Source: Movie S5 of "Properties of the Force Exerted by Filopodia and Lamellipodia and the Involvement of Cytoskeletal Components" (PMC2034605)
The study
The authors culture dorsal root ganglion neurons from 10-12-day-old rats for 24 to 48 h on coated glass. They hold silica beads 1 µm across with infrared optical tweezers near the growth cones and use bead position to measure the forces exerted by filopodia and lamellipodia.

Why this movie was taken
It is one of the recordings in which a bead was trapped in front of a filopodium tip. No drug is mentioned for it. It is a single grey-scale transmitted-light view with no fluorescent marker. The black cross probably marks the bead's resting position in the trap, as the red cross does in the paper's figures. Trap stiffness 0.006 pN/nm. The clock, upper right, is in seconds and runs from 0.60 to 129.20. The stated acquisition rate is 20 Hz, but the 246 frames are on average about 0.5 s apart by the clock. Scale bar 2 µm. The large body at upper left is not identified.

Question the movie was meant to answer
How does the filopodium behave near the bead, and does the bead's position in the trap change?

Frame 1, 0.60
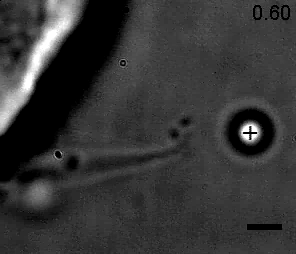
A thin, tapering process, probably the filopodium under test, reaches out from material beside the large unidentified body and ends a few micrometres short of the trapped bead. From other work, a filopodium is a membrane tube around a bundle of parallel actin filaments. Actin monomers add at the tip while retrograde flow, driven partly by myosin, draws the bundle back, so the balance between them sets whether it extends or retracts. The shaft can also swing or bend through forces at its base, and a growth cone uses these movements to explore and probe its surroundings.

The trap acts as a soft spring: at 0.006 pN/nm, a 100 nm displacement corresponds to about 0.6 pN. The experiment asks whether the filopodium can push or pull the bead away from rest by growing, sweeping or sticking to it.

For now the two appear separate. Clear space lies between the visible tip and the bead, and the bead sits centred on the cross, so the cell exerts no resolvable force on it. Two small dark bodies lie about 1 to 1.5 µm to one side of the tip, with no visible link to it, so they could be loose or carried on a thin or out-of-focus extension of the filopodium. One frame cannot show whether the process is growing, retracting or paused.

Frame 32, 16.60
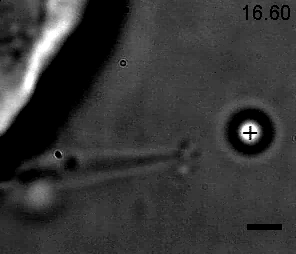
The filopodium's distal end is swinging through three dimensions while most of its shaft keeps nearly the same course. Two small bodies at the tip, perhaps membrane swellings or attached particles, move between dark and bright contrast, which suggests they pass through different focal depths. They swing around the shaft's end, come closest to the bead near 12.6 s as the distal shaft bends toward it, and have fallen back by 16.6 s. If they belong to the filopodium, the visible tip in my first note was probably not its true end.

Shifts of about a micrometre that reverse within seconds fit a pliant end, unattached to the glass, better than sustained actin assembly. Thermal motion could drive this, with forces at the base adding to it; loosely tethered debris would behave similarly.

The bead stays on its cross. Its dark ring is optical and wider than the 1 µm bead, so even the closest approach probably left a gap, with no resolvable push or pull.

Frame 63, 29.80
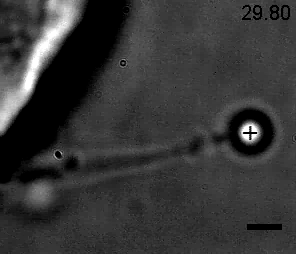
The filopodium's flexible end stops folding around the shaft tip and swings out in line with the bead, possibly making its first contact. Until about 25 s it flips between hooked and straight shapes, and near 20.6 s the small bodies sit to one side of the shaft with no visible link. By 27 s they lie toward the bead, and at 29.8 s a dark distal segment meets the bead's optical ring. Their repeated return over 30 s favours swellings on, or particles tethered to, a very thin distal filament.

Reach grows by roughly 1.5 µm in under 5 s, faster than filopodia usually elongate by actin assembly, so unfolding of existing length, by thermal motion or forces at the base, is more likely.

The ring hides the last 0.7 µm or so to the bead's surface, so contact is unproven. The bead's centre stays on the cross: any lateral force is probably below a few tenths of a piconewton, and a tip could touch or stick without yet pulling.

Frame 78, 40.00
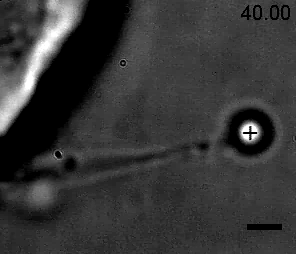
The filopodium's flexible end now stays beside the bead instead of folding back, and by 40.0 s it probably reaches it: the outer body merges with the edge of the bead's ring. Until then the inner body swings across the shaft axis by well over half a micrometre in seconds, whereas the outer one wanders less. A free end should swing most at its tip, so something may be restraining it: weak or intermittent adhesion to the bead, or the infrared trap, which can itself attract small refractile objects. The two bodies keep a spacing of roughly 1 to 1.4 µm, further evidence that a thin filament links them.

Both end a few tenths of a micrometre farther out. Actin assembly could do this in 10 s, but so could straightening.

The bead remains centred, so even if the tip touches it, no lateral push or pull is resolvable.

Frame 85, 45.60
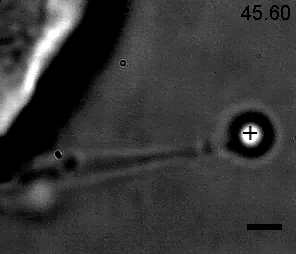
The filopodium's end is now probably attached to the bead and, at 45.6 s, seems to exert its first resolvable force on it. The bead sits off its cross by roughly 0.1 to 0.15 µm, or about 0.6 to 0.9 pN, having been centred 0.8 s earlier. Thermal motion in so soft a trap is only about 26 nm r.m.s., so chance alone is unlikely, though this is a single frame.

The bead moves across the filopodium's axis, toward the side to which the distal shaft has swung by several tenths of a micrometre since 40 s. That fits sideways drag through the tip better than pushing by actin assembly along the shaft. Forces at the shaft's base or bending of the shaft could supply it.

The outer body stays at the edge of the bead's ring while the inner one keeps swinging across the axis, which strengthens the case for a restrained tip. Adhesion would explain both, but a small object drawn into the trap could also hold there and disturb the bead.

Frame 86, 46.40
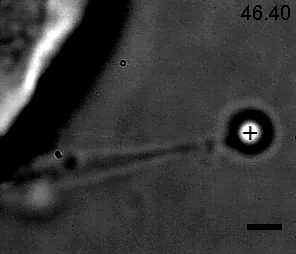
The filopodium's sideways load on the bead has eased within 0.8 s, and the trap has brought the bead back to its cross, leaving no resolvable lateral force. Over the same interval the distal shaft swings back by about 0.3 µm, in the same direction as the returning bead. That joint reversal supports transient drag through a compliant tip, although two frames cannot exclude an independent disturbance of the trap.

The tip probably has not let go. The outer body still notches the edge of the bead's ring and moves the same way as the bead, as a tethered end would. A bead this size in water should recentre in this trap within a few milliseconds, so its position follows the load almost at once, and either slackening of the filament or brief release would look the same here.

The shaft gains no clear length, so quick bending or swinging, perhaps thermal or driven from its base, explains the pulse better than actin assembly at the tip.

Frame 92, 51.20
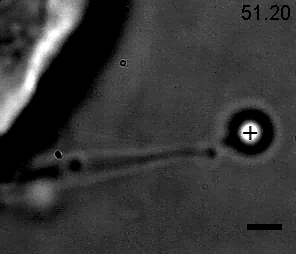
The filopodium's distal filament is probably still held at the bead, mostly with enough slack that its movement puts little load on the trap. The inner body swings back and forth across the shaft's axis over roughly 1 µm, often within a second, while the outer body stays near the same side of the bead's ring, shifting by perhaps 0.3 µm at most. A slack thread restrained at both ends would move like this, most in its middle, and thermal agitation with small shaft movements could be enough to drive it. Faint doubles of the inner body across the axis probably reflect motion within a frame or blending of frames.

The bead is not quite still. At 47.2 and 48.0 s it lies about 50 to 60 nm off rest, partly toward the filopodium, or roughly 0.3 to 0.4 pN. Before contact it never strayed more than about 30 nm, so this could be a weak, brief pull through the tip, though it is close to what thermal motion in so soft a trap allows. By 48.8 s it is near its cross again. The largest swings of the inner body leave the bead unmoved, so swinging alone cannot explain the 45.6 s displacement; my drag explanation would also require the filament to have been briefly taut. A separate trap disturbance remains possible. The shaft shows no sustained extension or retraction.

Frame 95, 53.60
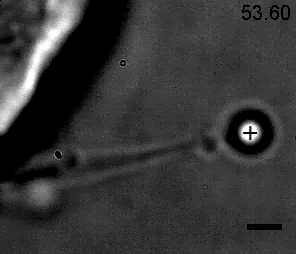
The filopodium's distal filament probably remains near or on the bead, still slack, with no resolvable force passing to the trap. The distal shaft straightens and swings by about 0.4 µm toward the line of the bead's centre. The inner body goes further, crossing by roughly 0.8 µm in 1.6 s and then falling back about 0.3 µm. This continues the earlier wobble and fits thermal bending, perhaps with small movements of the shaft. A round body near the shaft's base also shifts by a few tenths of a micrometre, so motion there may contribute, unless that body is loose.

The outer body's notch on the bead's ring shrinks to a slight bulge. The tip may have slid closer, turned out of focus or passed into the ring's shadow, but the ring hides which, so attachment is less certain than before. Release with the tip drifting away is unlikely, as no separate outer body appears in the gap.

The shaft gains no clear length, so nothing here requires actin assembly.

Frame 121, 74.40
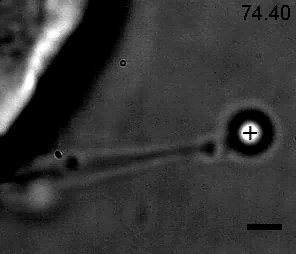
The filopodium's end most likely stays on the bead for these 20 s, which reverses the doubt in my last note, and near 67 s the bead is briefly displaced again. At 66.4 s the bead lies about 60 nm off rest, partly toward the filopodium, and at 67.2 s about 80 nm off in the direction away from it, along its axis: roughly 0.35 and 0.5 pN. Both exceed anything seen before contact, and it is near rest again by 68.0 s.

At 67.2 s a faint link also spans the gap between the inner body and the bulge on the ring, direct support for a thin distal filament. A momentarily straightened filament nudging the bead would explain the coincidence, but so slender a link can push only weakly, and a disturbance of the trap is not excluded. Nothing here requires actin assembly, because the inner body comes no nearer to the bead.

The outer body persists as a bulge on the bead's ring, moving a few tenths of a micrometre around the side facing the shaft. The inner body mostly ranges over about 0.5 µm across the axis, less than before, but at 70.4 s it swings about 0.7 µm to the other side and returns within 0.8 s, so the filament has not lost its slack.

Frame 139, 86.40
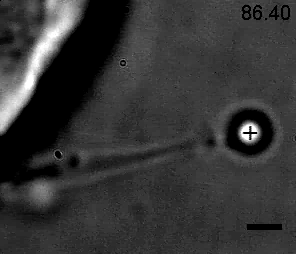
The filopodium's distal filament swings widely again while its end probably stays at the bead, and the bead is pulled or knocked sideways once more. At 80.8 s the bead lies about 0.1 µm off rest, roughly 0.6 pN, and is back within 0.8 s. It moves across the filopodium's axis to the same side as at 45.6 s, and the inner body lies to that side in both frames. That resemblance favours brief sideways drag through the filament. Yet the inner body often visits that side while the bead stays put, so the filament would have to be taut only momentarily, and a disturbance of the trap remains possible.

The inner body crosses the shaft axis over roughly 0.9 µm, reversing several times, but keeps its distance from the bead to within about 0.2 µm. A bulge on the bead's ring, probably the outer body, is hard to make out near 76.8 s, then recurs on the side facing the shaft. A compliant filament restrained near both ends would move this way, and thermal agitation could suffice.

The shaft's end shifts less and gains no sustained length. Its visible gap from the inner body opens and closes as contrast changes, so this need not mean breakage or retraction.

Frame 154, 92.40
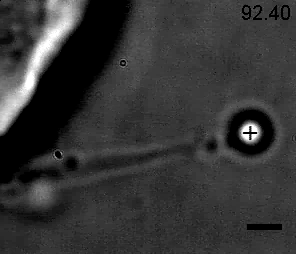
The filopodium's distal filament is probably still anchored at the bead and swinging on a slack tether, and it briefly shows its clearest connection yet. At 88.4 s the inner body fades out and the shaft continues as a thin line to the bulge on the bead's ring, supporting one filament that spans the gap. Because the body is back at nearly the same distance from the bead by 89.6 s, a change in its depth or orientation explains this better than growth followed by retraction.

The inner body covers about 0.8 µm across the axis, lying to one side at 87.2 s, nearer the bead's midline at 90.4 s and partly back by 91.2 s. Its distance along the axis varies by only about 0.25 µm. Thermal bending could account for this, with a small contribution from movement at the base, where the round body shifts about 0.2 µm.

The bead stays within about 50 nm of rest, including at 88.4 s when the link is plainest, except at 91.2 s. Then it lies about 60 nm off, away from the filopodium along its axis, or roughly 0.4 pN. This is smaller than the sideways excursion at 80.8 s and gone by 91.6 s, so it is at most a slight, momentary nudge.

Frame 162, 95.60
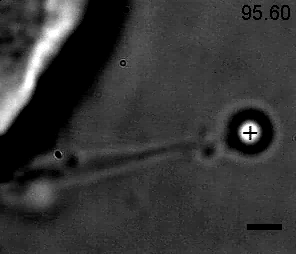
The filopodium's slack distal filament keeps swinging, with its end probably still on the bead and no sustained growth or retraction. At 92.8 s the inner body lies in line with the shaft and joins it almost without a break. By 94.0 s it has moved to one side, and after a partial return it is there again at 95.6 s, covering roughly 0.5 µm across the axis. It ends only about 0.2 µm farther from the bead, too little to distinguish retraction from bending.

At 95.6 s the distal shaft lies slightly to the opposite side from the inner body, so the two do not swing as one rigid rod. The filament probably bends sharply at their junction, and thermal agitation could suffice to drive it. A faint double across the axis probably reflects fast motion or blended frames.

A bulge, clearest at 94.4 s, persists on the bead's ring. The bead stays on its cross, so this probable contact transmits no resolvable lateral force.

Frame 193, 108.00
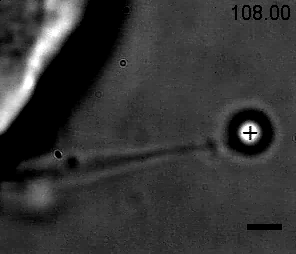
The filopodium keeps probing the bead on a slack distal filament without growing or retracting lastingly. The inner body crosses the shaft's axis several times over about 0.9 µm, once covering most of that between 96.0 and 96.4 s. At 97.6, 101.6 and 108.0 s it lies almost in line with the shaft, and at 106.0 s it sits to one side of a blunt shaft end. A faint streak then runs from it toward the bead, and by 108.0 s shaft and body look continuous again, so the gap was probably a kink or a change in focus rather than a break. It ends only 0.1 to 0.2 µm nearer the bead, within its usual wander, so thermal bending remains sufficient.

The bulge on the bead's ring nearly vanishes from 96.8 to 97.6 s, just after that large swing, and is back by 98.0 s, moving around the side facing the shaft. The outer end may have come off and returned, or only have tilted into the ring's shadow; its return to the same place favours continued or repeated contact.

The bead is as steady as it was before contact, within about 30 nm of rest throughout, so the filament now transmits no resolvable lateral load and the brief excursions seen up to 91.2 s have stopped for the moment.

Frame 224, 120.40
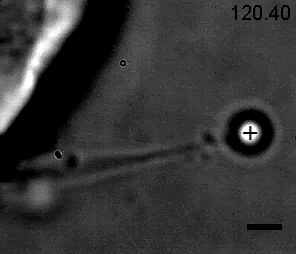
The filopodium's distal filament continues its slack swinging, with the outer end probably still at the bead. The inner body lies well to one side of the axis at 110.0, 114.4 and 120.4 s, but nearly in line with the shaft at 112.0 s, and ranges over about 0.8 µm in all. It ends little nearer to or farther from the bead, so there is no lasting growth or retraction, and thermal bending remains sufficient.

At 116.4 s the inner body almost vanishes, and a faint thin line runs from the shaft end to the bead's ring, much as at 88.4 s. This second glimpse strengthens the case for one continuous filament. The body is distinct again by 118.4 s, so it probably tilted or left focus. A faint partner across the axis at 114.4 and 120.4 s is probably blended motion.

The bulge on the ring recurs in most frames and fades only momentarily. From 110.0 s the bead's average position lies about 25 nm off rest, to the same side as the 45.6 and 80.8 s excursions, while the cell does not shift with it. If real, this is a steady lateral load of only about 0.15 pN, as a tether that had become slightly less slack might apply, but slow drift of the trap would look the same. No larger excursion occurs.

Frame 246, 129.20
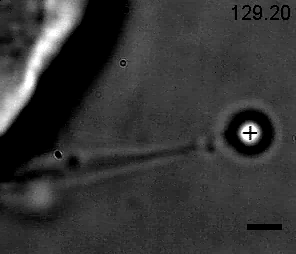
The filopodium ends the recording much as it has been since contact became likely: a steady shaft with a slack, restless distal filament and no lasting growth or retraction. The inner body crosses the axis over about 0.8 µm, reversing within 1 to 2 s, yet its distance from the bead along the axis varies by only about 0.25 µm. It joins the shaft almost seamlessly at 122.0 s, then lies to the other side at 127.6 s and is back by 129.2 s, as thermal bending could produce.

The bulge on the bead's ring is clear at 122.0, 127.6 and 129.2 s, so the outer end is probably still there. At 127.6 s it lies across the axis from the inner body, so the link bends rather than turning as a rigid rod.

The bead ends 30 to 40 nm off rest over the last 2 s, about 0.2 pN, on the side it has favoured since 110 s, but it had returned to or past rest near 125 s, so neither a steady pull nor trap drift is established. Contact therefore seems prolonged but mechanically weak: the bead was displaced clearly only in moments, at about 0.8 pN at 45.6 s, 0.5 pN at 67.2 s and 0.6 pN at 80.8 s, and their origin remains uncertain.

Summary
A filopodium is a membrane tube around actin filaments. It can change length through tip assembly and retrograde flow, and it can bend or swing. The trap reports lateral force on the bead as displacement.

This filopodium's shaft keeps nearly the same course, while its thin distal end, marked by two small bodies, is restless. Until about 25 s the end folds and swings beside the shaft. At 29.8 s it first points at the bead's ring, and from about 38 to 40 s it stays there. The abrupt gain in reach, 1.5 µm in under 5 s, fits unfolding better than actin assembly, since dorsal root ganglion filopodia extend at about 0.06 µm/s (PMC5626553).

After that the inner body keeps swinging by up to about 1 µm, while the outer one recurs as a bulge on the bead's ring, fading only for moments, longest at 96.8 to 97.6 s. This suggests a slack filament held near the bead. The inner body's distance from the bead stays within a few tenths of a micrometre from about 45 s, so there was no sustained growth or retraction.

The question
The movie largely answers it. The filopodium's flexible end explores the space, reaches the bead's ring at 30 to 40 s and probably stays there, but the ring hides the contact itself.

Bead position does change, briefly and repeatedly. Before contact the bead stays within about 30 nm of rest. After it, the bead is displaced by about 140 nm at 45.6 s (0.8 pN), 80 nm at 67.2 s (0.5 pN) and 0.1 µm at 80.8 s (0.6 pN), with smaller shifts of 50 to 60 nm near 47 to 48, 66.4 and 91.2 s. Each returns within about a second. The two largest go across the filopodium's axis to the same side; those at 67.2 and 91.2 s go away from it. From about 92 to 110 s the bead is as steady as before contact. Later its average lies about 25 nm off, which could be a weak steady load or trap drift. The excursions begin only once contact is likely, which favours the filopodium as their source, but they do not follow the visible swings of shaft or inner body, so a trap disturbance is not excluded. Vertical force cannot be judged by eye.

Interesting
First, the filopodium seems to end in a very thin filament carrying two bodies. They could be membrane swellings, cargo or stuck particles. I am fairly confident of the link (67.2, 88.4, 116.4 s), but not of their identity. Membrane dye with an actin label, or electron microscopy, would show whether actin continues through it.

Second, probable contact lasts about 90 s with only momentary sub-piconewton loads. Other work found that filopodia of these neurons often seal onto silica beads and pull with about 5 pN as they retract (PMC3749134). Here the filopodium does not retract, and slack or poor coupling to retrograde flow may absorb any pull. I have good confidence in the weakness, low confidence in the cause. Moving the trap away would take up slack and test attachment; comparing plain with adhesion-ligand-coated beads would test coupling.

Third, the distal end swings widely while the shaft moves less. In other cells, filopodia rotate actively by twisting their actin core, but at about 0.02 turns per second (PMC8960877), far slower than the reversals within 1 to 2 s here, so thermal bending is more likely. Movement at the base might still contribute. Faster tracking of filament and bead together, with and without myosin inhibition or ATP depletion, would show whether displacements follow tautening.

